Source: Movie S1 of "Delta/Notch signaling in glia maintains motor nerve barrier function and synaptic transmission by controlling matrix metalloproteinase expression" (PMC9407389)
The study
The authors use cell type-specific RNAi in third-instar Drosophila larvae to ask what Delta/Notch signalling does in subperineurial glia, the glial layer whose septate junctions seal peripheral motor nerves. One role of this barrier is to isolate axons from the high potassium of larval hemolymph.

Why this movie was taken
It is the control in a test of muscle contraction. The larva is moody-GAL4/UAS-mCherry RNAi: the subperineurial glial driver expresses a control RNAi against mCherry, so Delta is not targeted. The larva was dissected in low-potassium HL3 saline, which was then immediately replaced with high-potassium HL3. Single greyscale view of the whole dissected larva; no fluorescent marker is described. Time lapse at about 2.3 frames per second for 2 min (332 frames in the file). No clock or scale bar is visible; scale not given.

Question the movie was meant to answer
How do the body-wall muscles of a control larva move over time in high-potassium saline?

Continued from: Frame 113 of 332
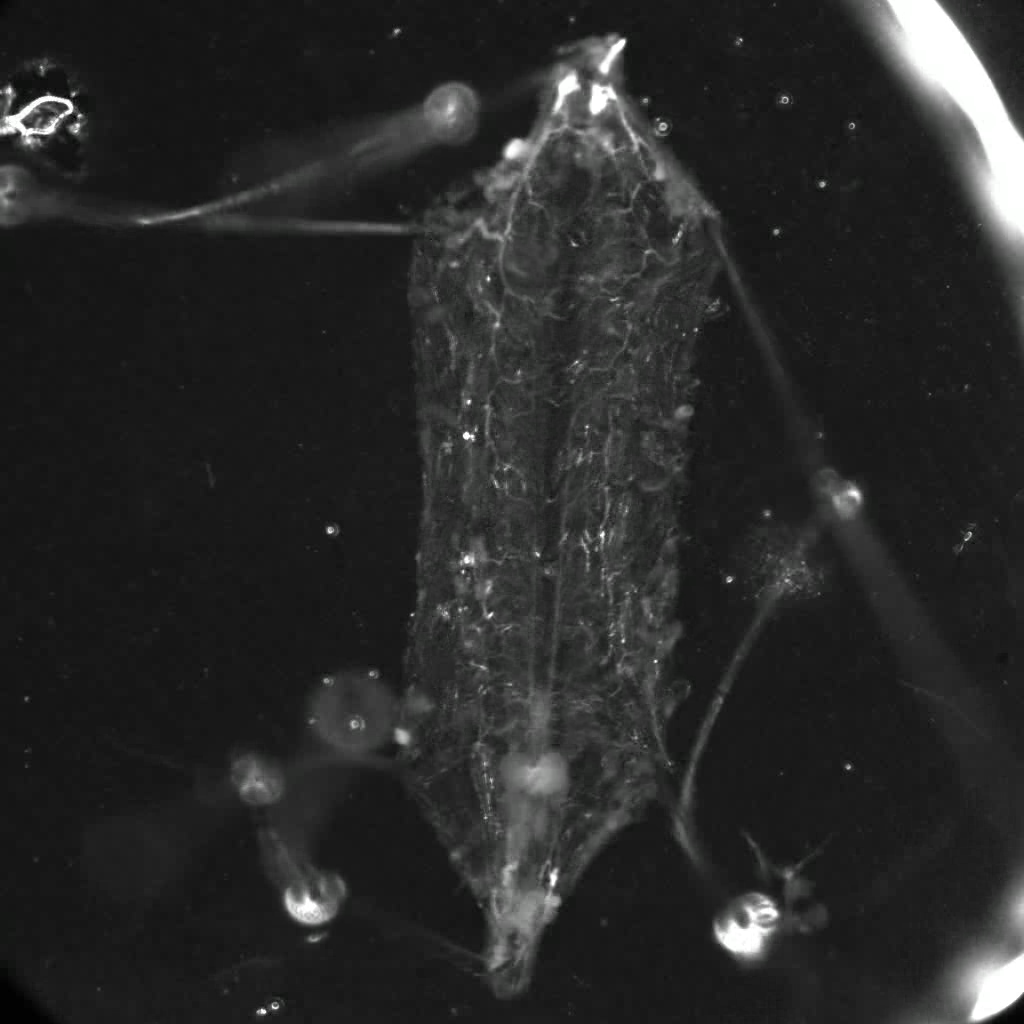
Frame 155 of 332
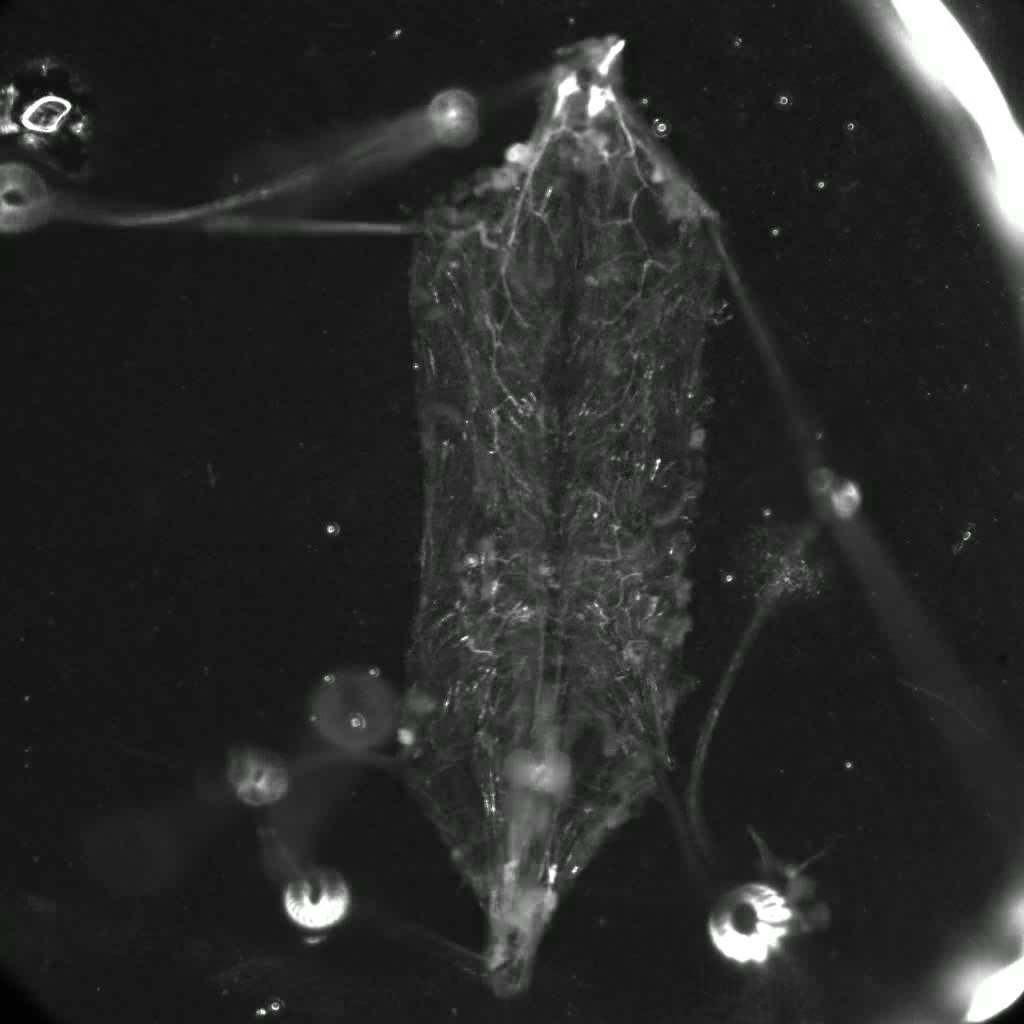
The body-wall muscles fall nearly quiet for about 9 s, apart from a small twitch near frame 125, and then contract strongly again. At frames 137 to 142 middle and head-side segments shorten together on both sides, pulling the tail-half wall headward; parts of that wall lose about a third of their length on one side. From about frame 143 shortening begins to appear progressively closer to the tail, reaching mid-trunk by the end. By frame 155 the side branches of the middle tracheae are crumpled crosswise, while long branches in the tail half are drawn out. The marginal nodule moves headward and outward, mostly after frame 141, as the brain and outside specks stay nearly fixed. The middle trunk also widens by about 6%, as shortening longitudinal muscles or relaxing transverse ones would allow.

A pause, a sudden two-sided contraction and then a tailward spread argue against tiring fibres or a fixed contracture. Motor-neuron bursts, with the glial seal keeping axons excitable, fit better: isolated larval CNSs also start backward waves with synchronous activity in anterior segments on both sides (PMC4637366). Direct potassium effects on fibres or nerve terminals could still contribute, and one control cannot prove the seal intact.

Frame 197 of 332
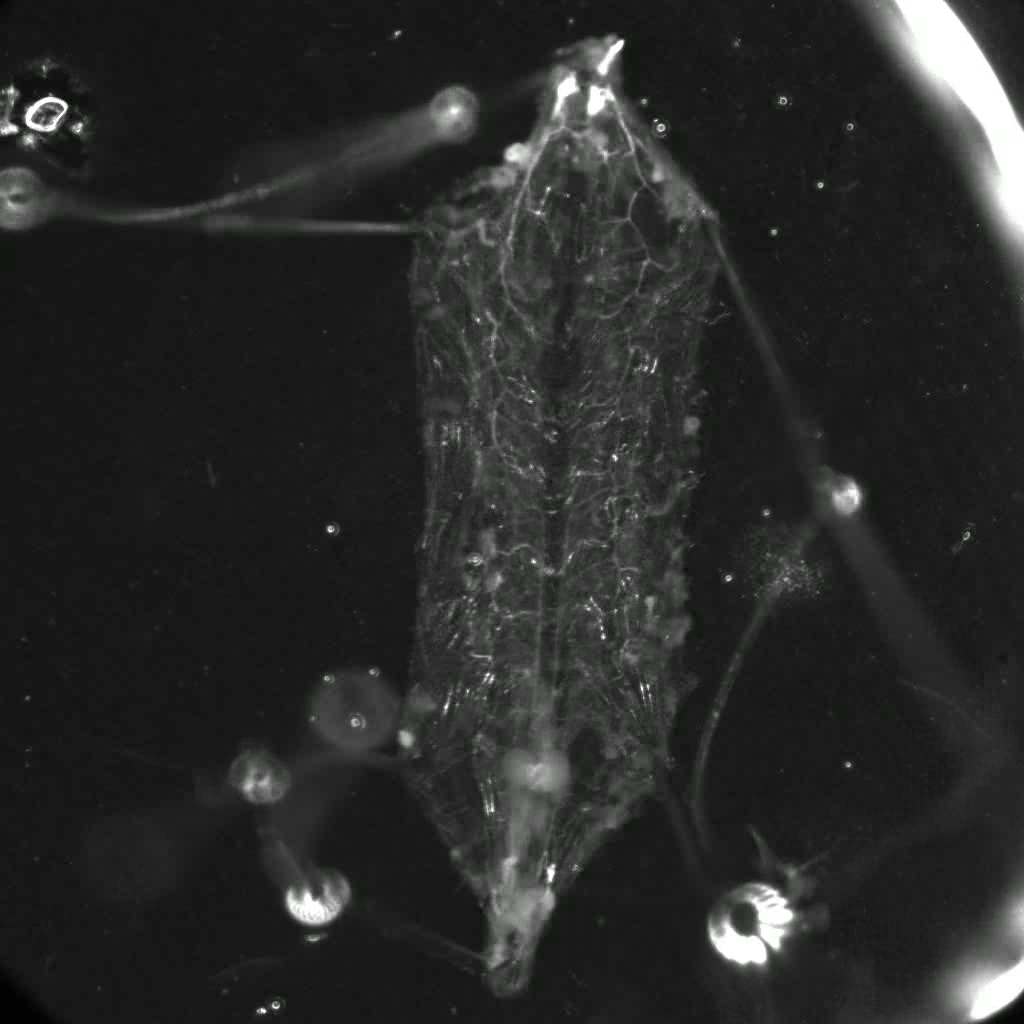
The body-wall muscles complete a tailward spread of shortening and then rest. Over about the first 6 s, to roughly frame 168, shortening moves through mid-trunk toward the tail half, most clearly on one side, while the head-side segments that shortened earlier lengthen again. The marginal nodule is carried tailward and slightly inward over the same 6 s, as the brain and outside specks stay fixed. Side branches bunched in the head-side half spread apart, tail-half tracheae become more curved, and more crosswise folds lie toward mid-trunk. For the remaining 12 s or so the wall is nearly still, with only a brief small movement near frames 187 to 189 and changing glints along individual fibres.

About 75 s after the likely potassium challenge, the muscles can still relax fully enough to be stretched by their neighbours, which argues against a fixed contracture. A slow backward-type wave followed by a pause fits intermittent motor output from a CNS whose axons remain excitable, as a working seal would allow. Unevenly depolarised fibres or nerve terminals could shift tension too, but they give no obvious reason for an ordered spread.

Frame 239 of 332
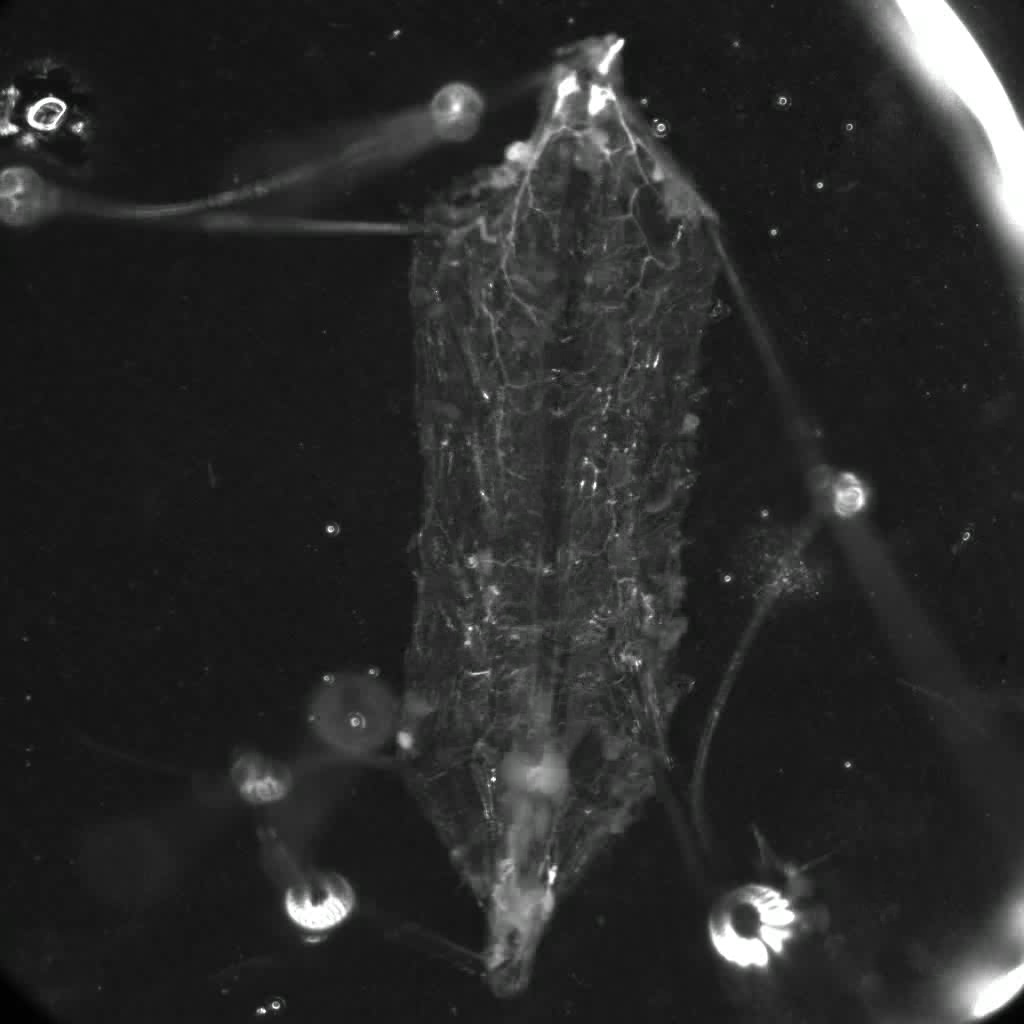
The body-wall muscles become much busier: after a quiet start, from about frame 204 they twitch repeatedly instead of making one slow swing. The mid-trunk wall now reverses direction every 1 to 3 s, against every 6 s or more in the preceding half minute. The sides also fall out of step: left and right wall moved largely together before, but now neighbouring segments shorten and lengthen at different moments on the two sides. The net change is small. Crosswise folds at mid-trunk open out and long tracheae there run straighter, head-side segments are a few per cent shorter and their lateral margin is scalloped, and the marginal nodule ends almost where it began.

About 93 s after the likely potassium challenge, rapid and poorly coordinated contraction shows that the muscles are neither locked nor silent. Separate left and right motor-neuron bursts would produce it, and isolated CNSs also switch between symmetric waves and asymmetric activity (PMC4637366). The change in tempo could also mean that axons or terminals are being slowly depolarised and are firing more readily. The movie cannot separate a new motor pattern from early overexcitation.

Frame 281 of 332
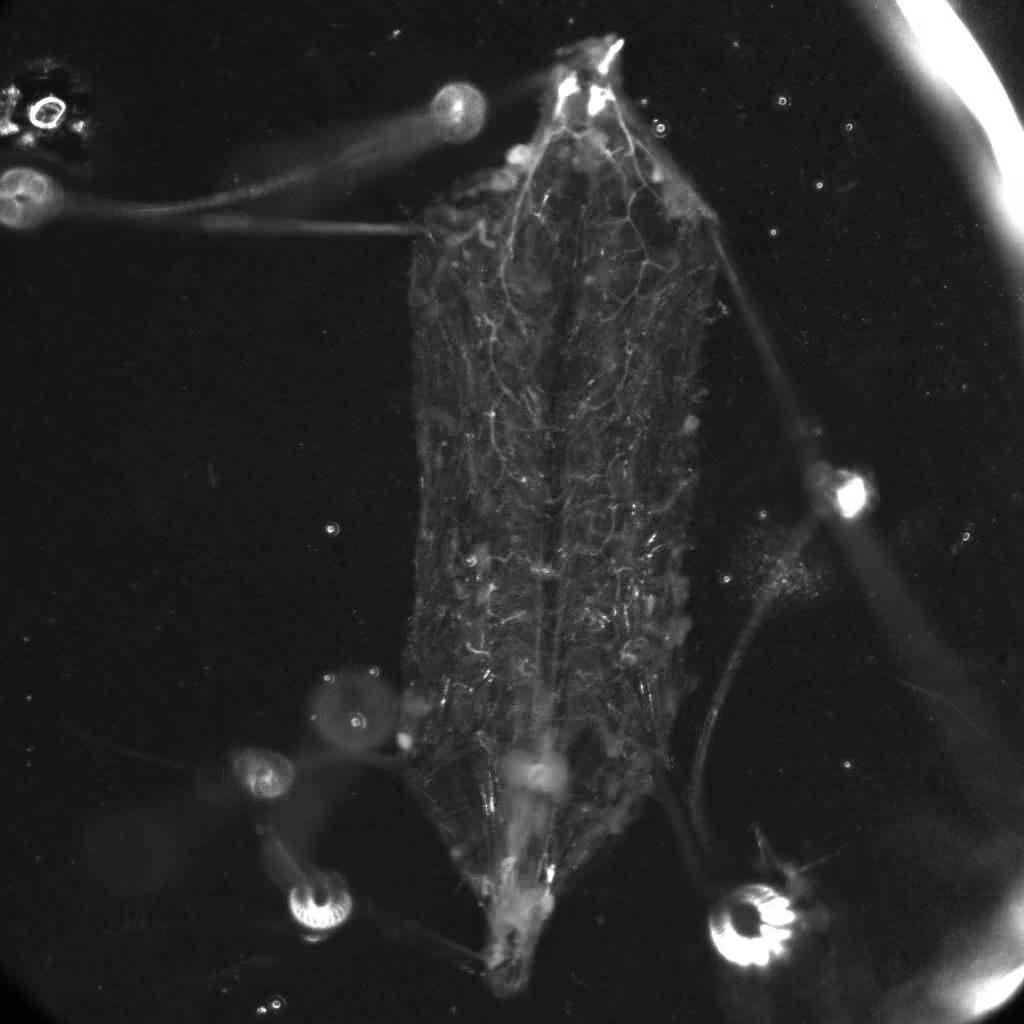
The body-wall muscles are still redistributing force about 111 s after the likely potassium challenge, now mainly near the ventral midline. Mostly in the first 6 to 9 s, tracheal branches on both sides of the tail-side middle wall swing into slanting paths that converge headward at the midline. Nearer the head, formerly straight branches turn wavy and crosswise. Middle-segment longitudinal fibres have therefore probably shortened, leaving parts of the middle wall 5 to 15% shorter and pulling the inner wall headward. The marginal nodule and brain barely move, so this shortening is stronger near the midline than at the margin.

The two sides reach a similar shape but not at the same moment: their strongest pulls come seconds apart, and one side goes on to shorten nearer the head between frames 258 and 270. After that the shape is largely held, with only small movements and changing glints along fibres. Mechanical coupling, or potassium acting evenly on all fibres, should make the sides move together, so separate left and right motor-neuron bursts behind a working seal fit better. Uneven exposure to potassium remains possible, and no two-sided travelling wave is evident.

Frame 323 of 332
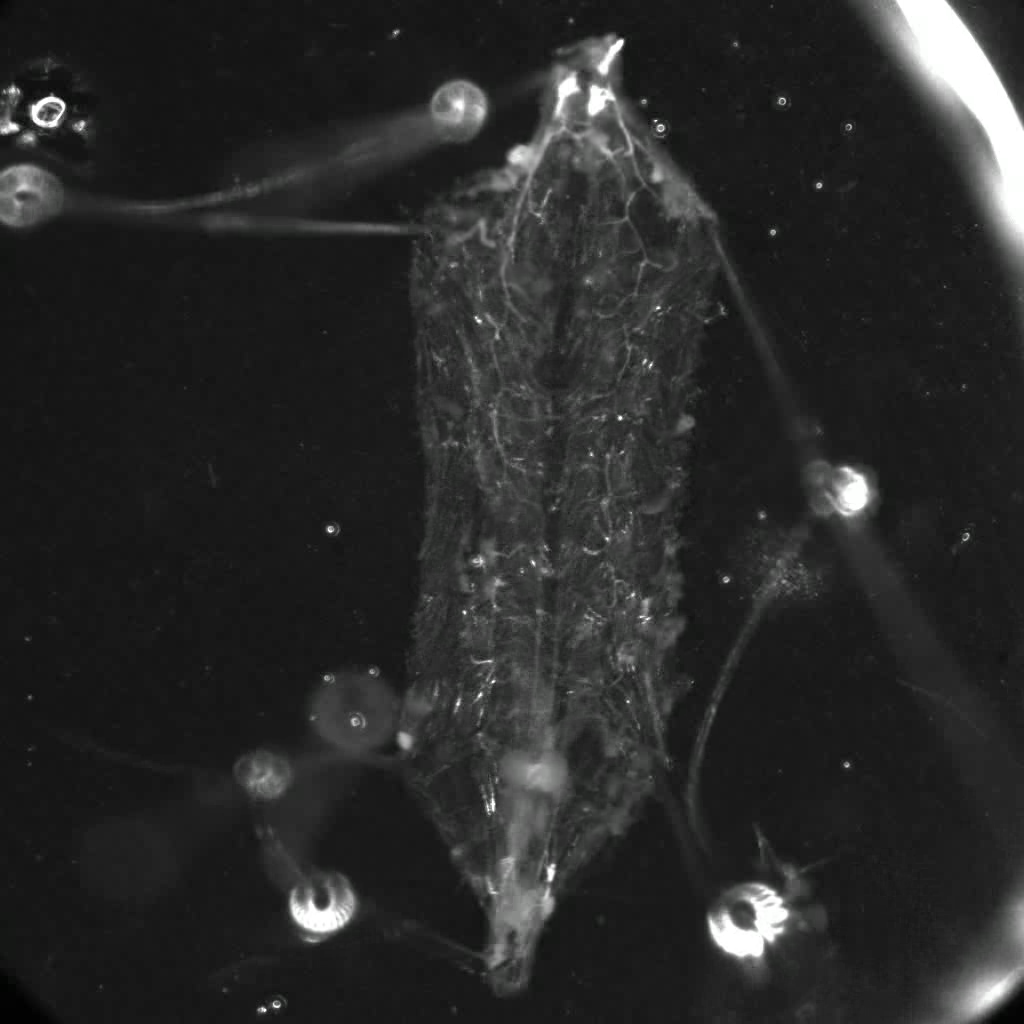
The body-wall muscles remain active about 130 s after the likely potassium challenge, but the middle segments now seem to be giving length back. The headward slant that tracheae took near the midline at frame 281 is lost: some branches there lie more crosswise, while longer ones on one side straighten along the trunk. The middle wall also narrows, its margins drawing in as the brain and outside specks hold still. Stretch by head- or tail-side segments, with middle longitudinal fibres relaxing, could explain this, although shortening lateral transverse muscles could narrow it too.

The change is not steady. The trunk appears narrower near frame 302, widens again by frames 309 to 316, and narrows again by frame 323. This repeated tightening and release within seconds fits bursts of motor-neuron firing behind a working glial seal better than a sustained contracture. Direct depolarisation of fibres or terminals remains possible, and no clear travelling wave is visible.

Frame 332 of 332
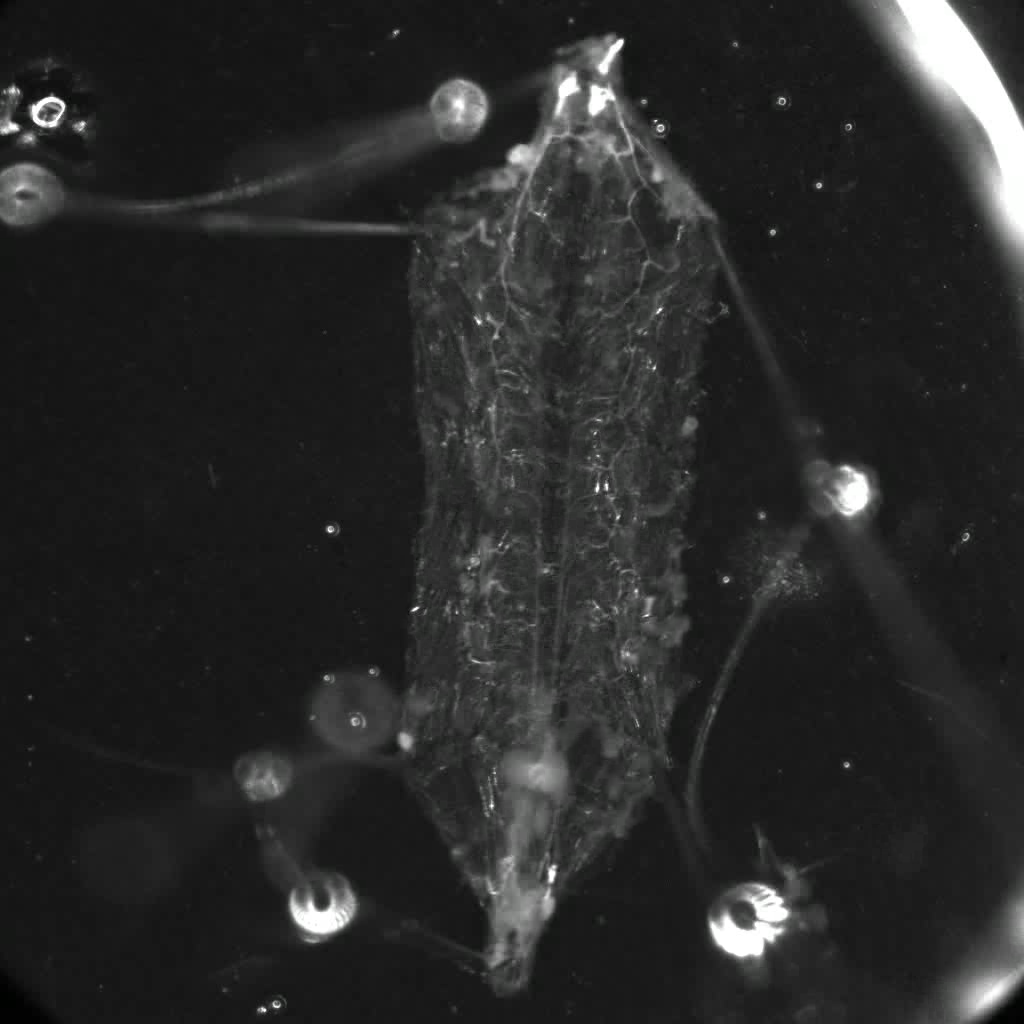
The body-wall muscles are still active when the movie ends, about 133 s after the likely potassium challenge, and the middle segments now tighten again. Over roughly 4 s, tracheal side branches on both sides of the midline fold into closely spaced crosswise loops, and a long branch in the tail half loses its smooth run. The shortening is modest and uneven: about 5 to 8% in middle segments on one side and only 2 to 3% on the other. The trunk widens slightly, carrying the marginal nodule outward, while the brain stays put. Longitudinal fibres there have probably shortened again, reversing the release seen at frame 323; relaxing transverse muscles could add to the widening.

Renewed contraction this late, stronger on one side, fits motor axons still firing behind an intact glial seal, with left and right output no longer closely matched. Direct potassium effects on fibres or terminals remain possible, so the seal's role needs comparison with Delta-knockdown larvae.

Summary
The body-wall muscles of this larval fillet are driven by motor axons that subperineurial glia seal from the bath, while the fibres themselves lie exposed to potassium. The muscles were active before the challenge: one side twitched tailward in the first second, and the middle wall moved headward on both sides by frame 24. In between they were nearly still as old saline was apparently drawn off. A surge at frame 25 (about 11 s) probably delivered the high-potassium saline.

Contraction was probably visible by frame 29, about 2 s later, and was strong by frames 30 to 35. Zones of shortening then travelled along the trunk on both sides: headward at about frames 58 to 70, headward again at 78 to 85, tailward at 95 to 110, and, after a synchronous contraction at 137 to 142, tailward once more until about 165. A near-pause followed. From about frame 204 (89 s) movement became faster and the two sides fell out of step; local tightening and release continued to the end (144 s). Because both ends are pinned, shortening segments stretch their neighbours, so the wall redistributes while trunk length barely changes.

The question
In this control larva, the muscles move within a few seconds of the probable potassium challenge and keep moving for the remaining 2 min or so. Movement is not one contracture: it comes as slow travelling waves in both directions (frames 71, 113, 155, 197), with a quiet spell of about 12 s before faster, less coordinated contractions (239 to 332). The waves cross a quarter to 40% of the trunk in about 5 to 7 s, similar in tempo to fictive forward and backward waves of the isolated larval CNS (PMC4637366).

The movie answers clearly that movement persists and, for the first 70 s or so, how it is patterned. It does not show why: axonal firing was not recorded and the saline change is inferred. A companion movie helps. In a larva with Delta RNAi in the same glia, taken through the same saline exchange, wall movement was about 40% of this control's in the first 20 s and about a tenth by the end. Fibres and terminals were exposed in both, so direct potassium action alone is unlikely to sustain the movement. That is one larva of each kind, and the Delta-RNAi larva was also quieter at the very start of its movie.

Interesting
First, shortening travels along the trunk in high potassium, headward and then tailward. This most likely reflects locomotor waves carried by axons that still conduct behind the seal. I am confident of the waves, less so of their cause. Cutting the segmental nerves, or imaging calcium in motor neurons and muscle together, would test it.

Second, the tempo rises and left-right coordination falls from about 89 s. The CNS may have switched to an asymmetric pattern, or axons and terminals may be slowly depolarising. I am confident of the change, not its meaning. Recording from nerve roots on both sides, or repeating the movie in low-potassium saline, would separate these.

Third, a one-sided twitch occurs before the bath is changed. The motor system was already active, so movement after the surge is not all caused by potassium. I am confident of this, and a longer low-potassium baseline would show how much movement potassium adds.

